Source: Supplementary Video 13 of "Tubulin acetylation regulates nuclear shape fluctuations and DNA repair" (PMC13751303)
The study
The authors damage DNA in cultured human cells with drugs or radiation and ask whether acetylation of microtubules affects the nucleus and the handling of DNA double-strand breaks. ATAT1 encodes αTAT1, the enzyme that acetylates α-tubulin on lysine 40.

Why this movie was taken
It follows DNA damage sites over hours, well after the drug was removed. The cells are RPE-1 (non-transformed human retinal epithelial) with ATAT1 knocked out, treated with 2 µM cisplatin for 24 h, washed, and filmed 2 days after washout. They express 53BP1–mCherry, which collects in foci at double-strand breaks. There is one panel, in what appears to be inverted greyscale, so stronger 53BP1 signal is darker; the faint grey oval is presumably diffuse nuclear signal. Spinning-disk microscope, z-stacks; how the planes were combined for this movie is not stated. One frame every 10 min for 7.6 h (46 frames). No clock or scale bar is visible in the first and last frames.

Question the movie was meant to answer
How do the 53BP1 foci in this nucleus behave over several hours, in number, size, brightness and position?

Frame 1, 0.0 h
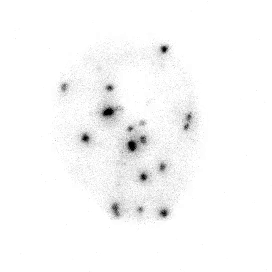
This nucleus still carries many 53BP1-marked sites two days after cisplatin was removed, so its damage response remains active. Cisplatin crosslinks DNA, and breaks arise mainly when replication forks or repair enzymes meet those crosslinks. In other work, ATM signalling and RNF168 ubiquitylate histones around a break, and 53BP1 binds that chromatin, limits end resection and favours end joining. A focus therefore reports a domain of modified chromatin, not the break itself, and should disperse when the signal ends.

53BP1–mCherry is concentrated in about 16 resolvable foci, over a weak pool filling the oval nucleus. The foci are unequal: two interior ones are large and intense, and three smaller ones lie beside the more central of these, the faintest of the three nearest the pale zone. Others are faint, elongated or paired, including several near the nuclear edge. The large ones could be merged repair domains, single long-lived lesions or 53BP1 bodies around under-replicated DNA; one frame cannot tell. The pale zone in the upper nucleus is probably a nucleolus, which excludes 53BP1.

Cytoplasmic microtubules can push on chromatin through the nuclear envelope, and these cells lack αTAT1, which acetylates them. The movie asks whether such foci persist, move, fuse or resolve; without a wild-type nucleus, it cannot by itself assign that behaviour to αTAT1 loss.

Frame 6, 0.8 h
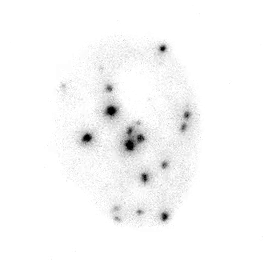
The nucleus appears to be ending the 53BP1 response at some sites while building it up at others. The focus at its left edge fades steadily until barely detectable. The elongated focus at the lower-left edge opens into two parts, which both dim, so it probably comprised two neighbouring damaged domains or one domain that was coming apart. Fading fits loss of the histone marks as repair finishes, though 53BP1 can also leave before a break is sealed. Over the same 50 min the central cluster gains roughly 30% in 53BP1 signal and the left interior focus grows larger and more intense, so bleaching alone is unlikely; continued recruitment or chromatin compaction could explain the gain. Movement out of the imaged planes remains possible for the edge foci.

The large focus beside the presumed nucleolus loses its side extension and rounds up, perhaps by absorbing it. In the central cluster, the upper small focus edges slightly closer to the large one, but they remain distinct. Most other foci keep their relative places, as expected for chromatin-tethered domains with local mobility.

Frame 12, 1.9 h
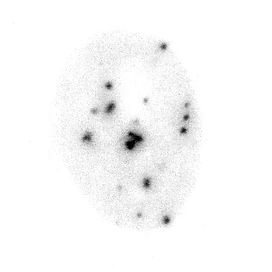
The nucleus is clustering some damage domains while it clears others and marks new ones. In the central cluster, the small 53BP1 focus on the right already abuts the large one at 1.7 h; by 1.9 h the upper small focus has joined too, leaving one intense, angular body, while the fourth and faintest focus, nearest the pale zone, stays apart. The cluster's total signal does not change as they join, which fits existing domains coming together better than fresh 53BP1 filling the gaps, although the large focus is partly saturated. In other work, nuclear actin or microtubule forces passed through the LINC complex can bring breaks together, and fusing 53BP1 foci join slowly and usually do not become spheres, as expected for 53BP1-bridged chromatin rather than free droplets [PMC10620078]. Overlapping or touching domains remain possible.

The large focus beside the presumed nucleolus and the left interior focus both lose intensity, mainly after 1.4 h, so the latter's earlier growth was transient. The lower-right interior focus and the lower-left pair nearly vanish.

Meanwhile, weak foci emerge at the nucleolar margin, between the two dimming foci and above the right-edge pair. These suggest new or renewed 53BP1 recruitment, perhaps at residual crosslinks, although axial movement could contribute. Total focus number therefore hides ongoing turnover.

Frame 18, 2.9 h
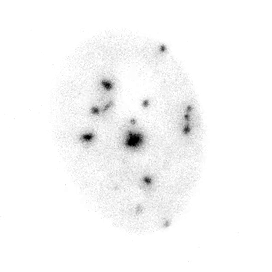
The central damage domain is consolidating: after the rapid joining before 1.9 h, its lobes take about an hour to draw into one compact, nearly round 53BP1 body. This strengthens the case for coalescence over chance overlap. Such slow rounding suggests a viscous assembly restrained by its chromatin, though chromatin compaction could do the same.

Contact elsewhere does not end in fusion. Beside the presumed nucleolus, the former large focus thins into a strand reaching its weak neighbour by about 2.4 h; the neighbour then strengthens as the strand fades. 53BP1 may be redistributing between them, or one site resolving while the other is activated. The three right-edge foci briefly form a near-continuous line, then separate into beads, perhaps along a shared chromatin stretch.

The left interior focus dims until about 2.4 h, then recovers, so its intensity fluctuates rather than simply declining as repair completes. The upper-left focus and the one on the nucleolar margin also strengthen, while the lower-right edge focus steadily fades, arguing against bleaching as the main cause.

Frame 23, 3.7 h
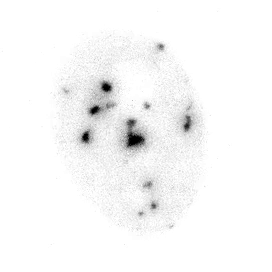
The nucleus is remodelling its central damage domain again: the rounding reported at 2.9 h was temporary, so simple relaxation of a fused droplet no longer explains its shape. The large 53BP1 body becomes wedge-shaped. The small focus above it, the fourth member of the original cluster that stayed out of the joining by 1.9 h, strengthens and is linked to it by a bridge at 3.7 h. Tethered chromatin is probably pulling on the body, or 53BP1 is spreading along chromatin between two sites; the bridge could precede another fusion, or a budding.

In the lower nucleus, the interior focus elongates by 3.4 h, then dims as a separate focus appears below it at 3.5 h and strengthens. Splitting and fresh recruitment both fit. At the right edge, the lower two beads draw together as the top one fades.

Beside the presumed nucleolus, the strengthening neighbour is now intense while the strand shrinks to a faint remnant. A weak focus also appears near the left edge, about where one faded early on, so that site may be signalling again. Overall, 53BP1 held in foci rises by about a quarter in this interval while the diffuse pool hardly changes, so recruitment now outweighs clearance, unless more of the foci have entered the imaged planes.

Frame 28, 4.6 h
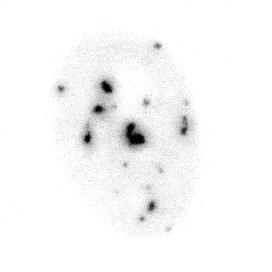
The nucleus draws a fourth damage domain into its central body, favouring fusion over budding as the outcome of the bridge seen at 3.7 h. This small upper 53BP1 focus, separate until then, intensifies while tethered by a thin neck until about 4.4 h. The neck then thickens quickly, leaving one hooked body by 4.6 h. Its failure to round immediately fits tethered chromatin or a viscous assembly, though 53BP1 spreading along connecting chromatin could also fill the gap. The three domains that joined by 1.9 h stay together as the lower part of the hook.

Other domains deform reversibly. The left interior focus stretches into a rod by 4.2 h, then 53BP1 concentrates at its lower end, leaving a faint tail. The right-edge beads merge into a rod, separate by 4.1–4.2 h and reconnect, so contact there does not commit them to fusion. Chromatin motion probably drives both, but rotation in depth could contribute.

Meanwhile, the left-edge focus strengthens steadily and weak foci emerge below the central body, at least one of them transient. The nucleolus-side strand nearly disappears, so local resolution continues alongside new or renewed recruitment.

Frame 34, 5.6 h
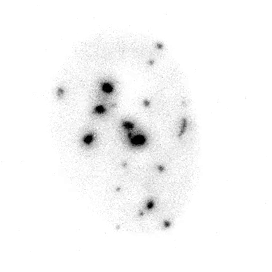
The nucleus begins to part the fourth domain from its central body, so the joining I favoured as fusion at 4.6 h was not stable. The hooked 53BP1 body holds its shape until about 5.2 h. Its upper lobe, the last domain to join, then shifts outward, and the neck narrows to a small bead by 5.6 h. The lower lobe, formed by the three domains that joined by 1.9 h, stays compact. The two lobes probably kept separate chromatin anchors while sharing a 53BP1-rich zone, and chromatin motion is now stretching it. Rotation in depth could exaggerate the separation.

Other domains are consolidating. The left interior focus loses its tail by about 5.2 h and becomes compact, while the upper focus beside the presumed nucleolus rounds and intensifies. The right-edge beads instead thin into a weaker rod.

The lower-right edge focus strengthens steadily, as does the one below and to the right of the central body, and a weak focus near the top persists from 4.7 h. A faint signal also shows at the lower-left edge, near where a pair had faded by 1.9 h. Recruitment or renewed signalling therefore continues, though axial movement could contribute at the edge.

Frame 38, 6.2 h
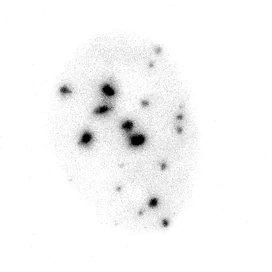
The nucleus completes the separation of its central damage domains, but not by pulling them further apart. The two lobes keep almost the same spacing while the 53BP1 bead between them joins the lower lobe by 5.9 h; the remaining neck thins and has nearly gone by 6.2 h, leaving two compact bodies. Stretching, which I proposed at 5.6 h, therefore does not explain this last step. The shared 53BP1 probably drew back onto two separately anchored domains, or left the bridge as its histone marks were lost.

Compactness is also reversible beside the presumed nucleolus: the upper focus becomes two-lobed at 5.9 h, then draws together, while its lower neighbour loses intensity and stretches into a rod whose orientation turns. Local chromatin motion fits, though tilting in depth could contribute.

The right-edge rod resolves into beads by 5.7 h, again without lasting fusion. The left-edge focus strengthens as the topmost one fades, so recruitment and loss continue side by side.

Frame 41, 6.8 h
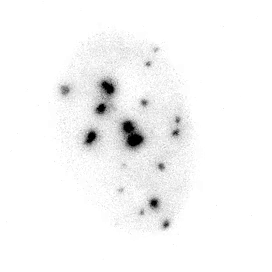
The nucleus brings its central damage domains back into contact, so the separation I called complete at 6.2 h was only another phase of a reversible association. The two bodies are still distinct at 6.4 h, then draw closer, and by 6.8 h they touch across a pinched boundary. The upper body also gains 53BP1 signal, probably by new recruitment or by chromatin compaction. Because they do not round into one, separate chromatin anchors probably still hold them apart. The nucleus narrows by about 7% across its short axis in this interval and the left interior focus and right-edge beads shift inward, so a change of nuclear shape or tilt could contribute to the approach.

Beside the presumed nucleolus, the upper focus lengthens and becomes lobed again, while its lower neighbour contracts from a rod into a compact body, leaving a faint remnant on one side. The left-edge focus reverses its long rise and fades after 6.4 h. The top right-edge bead, already weak, sinks to about the level of the diffuse pool at 6.8 h, too marginal a change to count as resolution. The bright interior domains persist.

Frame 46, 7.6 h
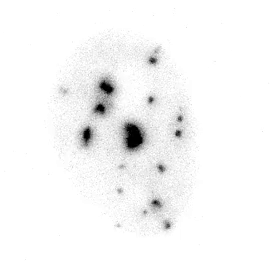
The nucleus joins its central damage domains once more, so the anchors I invoked at 6.8 h did not keep them apart. The pinched boundary fills with 53BP1 by 7.1 h, and a waist persists at 7.3 h. The notch then becomes shallower, leaving one broad, kidney-shaped body by 7.6 h. This fits slow coalescence of domains that remain linked, though the saturated signal could hide an internal boundary, and the earlier separation gives no reason to call this joining permanent.

Elsewhere, the left-edge focus fades to less than half its intensity at 6.8 h and the lower interior focus dims and becomes irregular, while the upper-right focus strengthens steadily. A weak focus returns at the lower-left edge, where one flickered at 5.6 h. The signal above the right-edge beads stays marginal.

At 7.6 h about 17 foci remain, against about 16 at the start, although the four original central foci now count as one. Together they hold well over half again as much 53BP1 signal as at 0.0 h, so turnover and repeated association bring no net clearance. Attributing this to αTAT1 loss still requires wild-type nuclei.

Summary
53BP1 binds modified chromatin around DNA breaks, so each focus reports a signalling domain rather than the break itself. This nucleus keeps that response active two days after cisplatin washout, clearing, sustaining and remodelling domains side by side. In the centre, three foci join by 1.9 h with no change in their total signal, compact by 2.9 h and are not seen to part again. A fourth focus, separate until then, is bridged to them at 3.7 h, joins into a hooked body by 4.6 h, parts by 6.2 h, touches again at 6.8 h and is included in one kidney-shaped body by 7.6 h. Lasting union of some domains and reversible association of another fit 53BP1-rich assemblies held on mobile chromatin better than freely fusing droplets. In other human cells, late 53BP1 foci likewise fuse slowly, usually without becoming spheres, and this was attributed to bridging between chromatin-bound 53BP1 [PMC10620078].

Beside the presumed nucleolus, a large focus dwindles from about 1.4 h while its neighbours strengthen by 4.6 h. Peripheral foci fade and reappear. Most domains nevertheless keep their neighbourhoods, as expected for tethered chromatin. Persistent signalling probably reflects unrepaired or recurring lesions, but the movie does not show repair itself.

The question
The movie answers this partly. Focus number changes little, from about 16 at 0.0 h to about 14 at 2.9 h and about 17 at 7.6 h, partly because four central foci become one. 53BP1 signal in foci changes more: it falls by about 13% until 2.0 h, then nearly doubles by 7.6 h, and the foci's share of nuclear signal goes from about 45% to 36% and then 53%. Saturation makes the late rise a minimum estimate. The diffuse pool stays roughly level and total nuclear signal also rises, so bleaching does not dominate; more 53BP1–mCherry or a change in what the planes capture could contribute. The gain is mostly in a few interior foci, notably the central body and the upper focus beside the presumed nucleolus (compare 0.0, 4.6 and 7.6 h), while edge foci mostly weaken or fluctuate. Displacements are mainly local. The nucleus itself lengthens by about 6% by 1.9 h and narrows by about 7% between 6.2 and 6.8 h, so reshaping or tilting may move foci and alter apparent contact. Saturation and unknown plane combination also limit measurements of size and fusion. One knockout nucleus cannot show whether αTAT1 loss causes this behaviour.

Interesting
1. Some 53BP1 foci return to nearly the same place. The left-edge focus is present at 0.0 h, absent at 1.9 h, strong at 6.2 h and faint at 7.6 h; the lower-right edge focus dips to near the diffuse level around 4.4 h and recovers by 5.6 h. Lesions may signal intermittently (low to moderate confidence; axial movement competes). Full three-dimensional tracking with a chromatin marker would test this.

2. Within one cluster, three domains join and stay joined while a fourth joins, parts and rejoins, suggesting that the fourth has its own chromatin anchor (moderate confidence for the association pattern, low for mechanism). Super-resolution imaging, photobleaching of one lobe, and LINC, actin or microtubule disruption would help, with wild-type and αTAT1-rescued cells.

3. 53BP1 becomes concentrated in a few interior domains, several near the presumed nucleolus. They could be persistent lesions or 53BP1 bodies. Simple competition for a limited pool is not well supported, because the diffuse pool is not depleted as they grow (low confidence). Unsaturated intensity measurements, γH2AX and nucleolar staining, and cell-cycle markers would distinguish these.

